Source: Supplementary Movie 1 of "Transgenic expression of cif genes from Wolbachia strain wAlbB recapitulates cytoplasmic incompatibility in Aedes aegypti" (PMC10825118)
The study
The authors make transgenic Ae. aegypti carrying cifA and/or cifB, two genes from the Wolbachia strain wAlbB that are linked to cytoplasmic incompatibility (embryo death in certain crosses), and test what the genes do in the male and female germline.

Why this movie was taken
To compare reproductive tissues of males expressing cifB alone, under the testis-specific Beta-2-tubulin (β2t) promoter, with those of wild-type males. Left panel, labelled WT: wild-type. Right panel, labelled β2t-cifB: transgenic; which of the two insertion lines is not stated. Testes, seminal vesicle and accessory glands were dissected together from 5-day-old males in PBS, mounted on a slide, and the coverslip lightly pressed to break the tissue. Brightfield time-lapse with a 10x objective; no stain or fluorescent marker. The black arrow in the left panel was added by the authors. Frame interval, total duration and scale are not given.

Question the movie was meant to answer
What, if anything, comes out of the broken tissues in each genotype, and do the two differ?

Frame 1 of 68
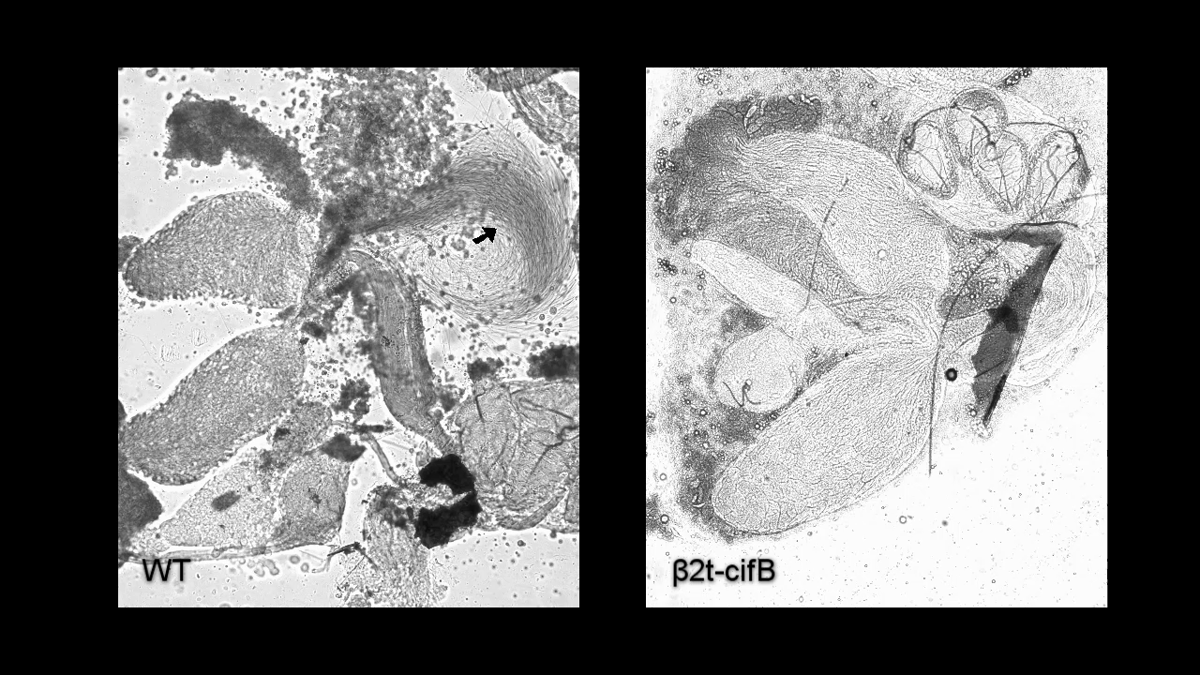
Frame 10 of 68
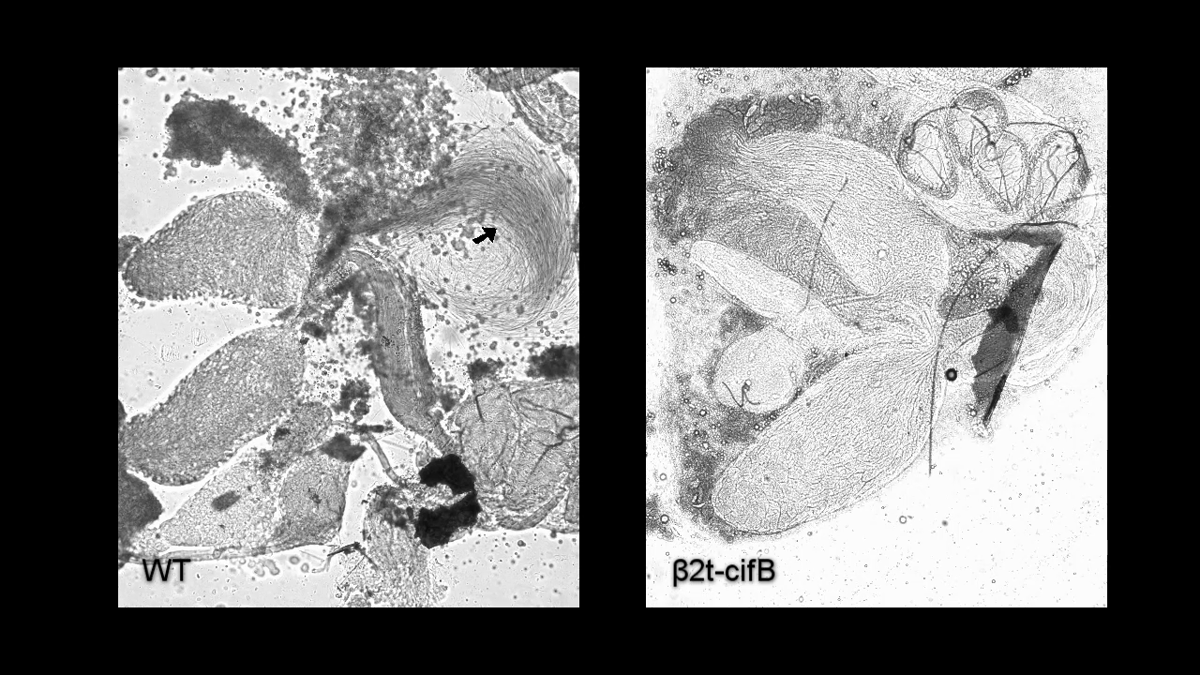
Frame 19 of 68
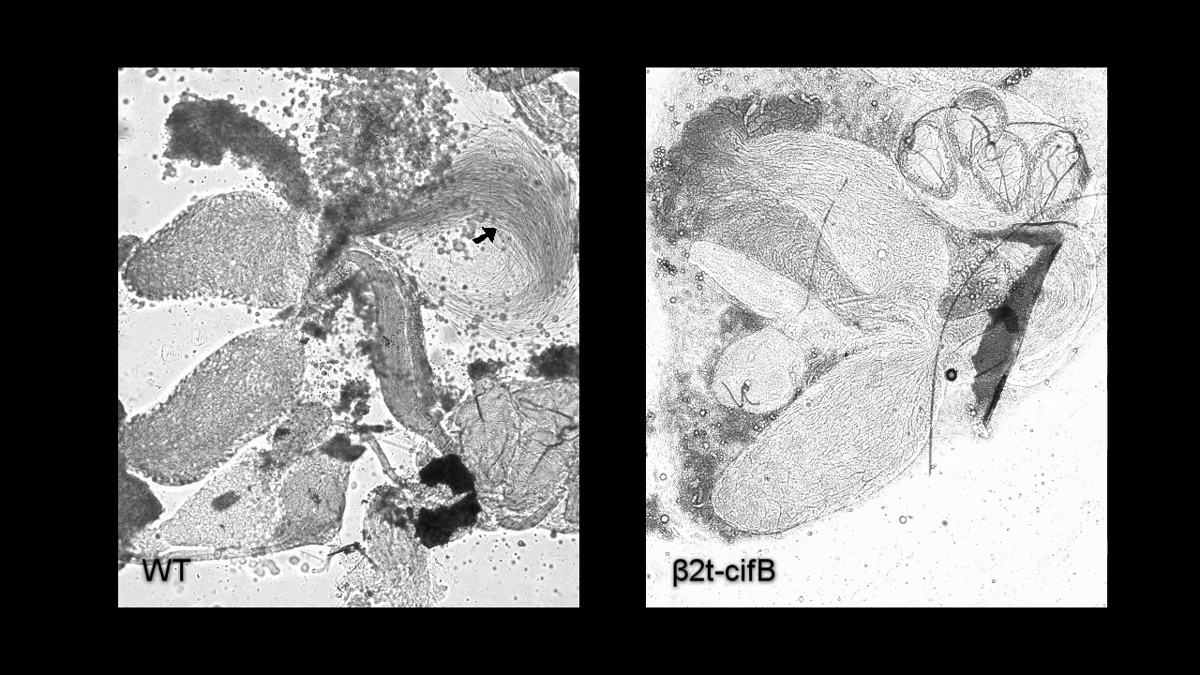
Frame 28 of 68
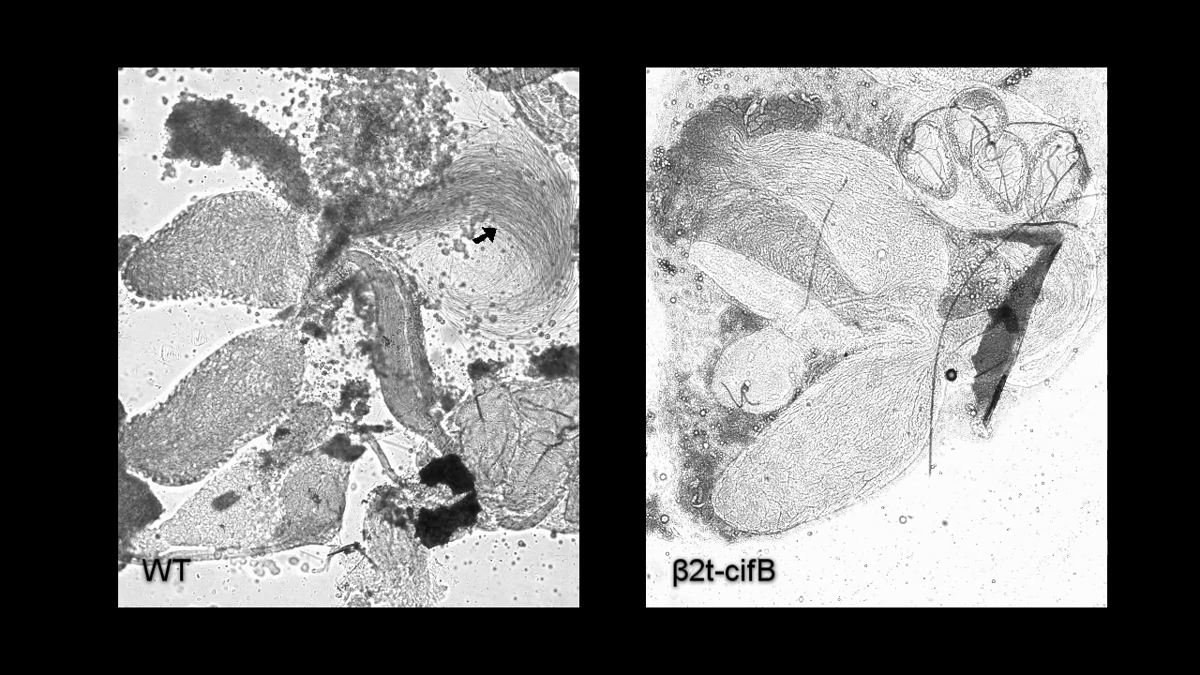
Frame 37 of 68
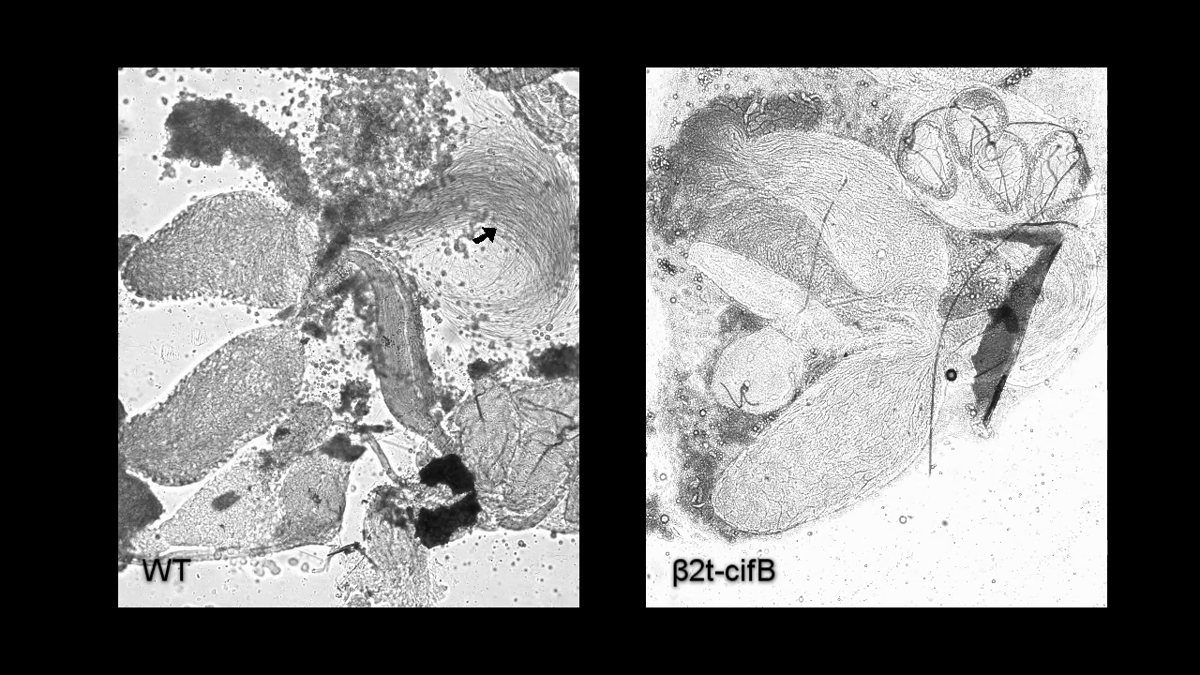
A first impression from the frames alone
Nested, near-concentric arcs in the cifB preparation resemble a sperm swirl but do not move. Seen: fine, smooth, nested arcs curve around the outer side of the dark fragment and keep their pattern and place from first to last frame, while striated material elsewhere in the same preparation flows. Inference: their curvature and spacing resemble the wild-type swirl, so they could be released sperm with inactive flagella. That would change the reading from no mature sperm released to sperm released but not moving. A folded membrane, cuticle edge or dried flow line is equally possible.

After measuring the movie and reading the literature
Slow, nested lines are probably not sperm
In one squashed cifB-only mosquito preparation, a patch of nested curved lines only creeps while wild-type sperm in the other panel move vigorously; it is more likely squashed tissue or gland content than immobile sperm, but nothing in this movie can identify it.

The movie compares one wild-type and one cifB-only preparation, and the paper concludes that only the wild type releases mature sperm. The first reader pointed to nested arcs in the cifB panel that might be sperm that do not swim.

The decisive tests cannot be run. There is no stain, no second preparation and only a 10x view, so the identity of the arcs is untested. A test that I could run also failed: I could not trace a single closed rim around the arcs, because one tracer followed the panel border and the other hopped between lines. I no longer claim a membrane-bound lobe.

What is seen is narrower than first stated. The arcs are present from the first to the last frame. They do not circulate. But they creep: of 19 non-overlapping blocks that could be matched between frames 1 and 67, 11 moved under 1 px and 8 moved 1 px or more. That is no more than in a still wild-type gland, where 13 of 20 did. In the wild-type swirl only 3 of 40 blocks could still be matched by then, and its frame-to-frame change was 0.78 against 0.15 in the arcs. The arcs are therefore slow and passive-looking, not fixed.

Texture does not settle the question. Line spacing and coherence resemble the wild-type swirl, which speaks against my reading. The length of unbroken lines resembles the necks of the cifB lobes, which speaks for it, although motion may shorten lines in the wild type.

Nor does stillness exclude sperm, since sperm in the seminal vesicles of this species are described as mostly inactive. The empty spermathecae of females mated to either cifB line argue against working sperm, but immotile sperm might not be stored.

By place, beside what I infer to be terminal cuticle and rectum, flattened tissue, membrane or gland content is the likelier answer, about 70% together. Immotile sperm gets about 12%, spermatid bundles 8%, and flow, drying or compression 10%.

I viewed all four figures, both supplementary figures and one page of the Reporting Summary. None shows or explains this patch; replication is reported for crosses, not squashes. What remains is one unexplained patch in one squash: weak ground for revising the paper, but a reason to stain such a preparation for DNA and tubulin.

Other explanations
The first three are exclusive of the 70% above.
1) Immotile released sperm, about 12%. For: curved coherent lines with WT-swirl-like spacing and coherence; sperm in Ae. aegypti seminal vesicles are mostly inactive (PMC6898104), so stillness does not exclude sperm. Against: place beside the plate rather than at a testis or seminal vesicle (inferred); longer unbroken lines than in the WT swirl (but WT lines are moving, which may shorten them); 0% of females inseminated by B1 or B2 males, though sperm that cannot swim might not be stored.
2) Undifferentiated spermatid bundles, about 8%. For: filamentous DAPI signal inside the cifB testis. Against: no recognisable testis around the arcs (inferred).
3) Flow or drying lines, or compression, about 10%. For: heavy compression, refresh steps near frames 49 and 59-60, creep. Against: arcs persist across the refresh (0.955).
4) Folded membrane or cuticle alone: about 25%, counted inside the 70%. For: contact with the plate. Against: the arcs change more between frames (0.15) than the plate (0.08).

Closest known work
Nearest: PMC10825118 (source, opened in passages and figures). Same animals and movie; reports no sperm release or transfer for cifB alone. What is left as new: only that a patch of slow nested lines is present and unexplained.
PMC6898104 (opened in passages): Ae. aegypti sperm mostly inactive in the seminal vesicles; no cif genes, no squash patch.
PMC12217529 (opened in passages): anatomy of the Ae. aegypti male tract; no cif genes.
PMC11813569 (opened in passages): cif-expressing Drosophila make fewer and misshapen sperm; different species, no immotile-sperm patch in the passages read.
PMC10047532 (opened in passages): CidB toxic without CidA in Drosophila.
PMC8612931 (opened in passages): cifB in Anopheles males gives sterility.

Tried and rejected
Closed rim as proof of a membrane: tried twice, not established, so the claim made earlier that the rim closes at both ends is withdrawn. "Arcs keep their place to the end": narrowed, 8 of 19 blocks moved 1 px or more. The 32-block count: kept only as overlapping blocks over part of the patch. Line texture as a discriminator: rejected, it points both ways and is close to pixel size. Concentric fit: weak, control lobe 0.65. Late correlation loss as proof of motion: rejected, near-still controls lose it too. Fraying of the WT swirl edge: seen by eye only, not measured, and not used as evidence. Whole-panel drift: most rigid points under 0.5 px, one plate point 1.7 px. One search for gland secretion mistaken for sperm found nothing. The label "artefact" means a probable look-alike of the squash, not a proven one.

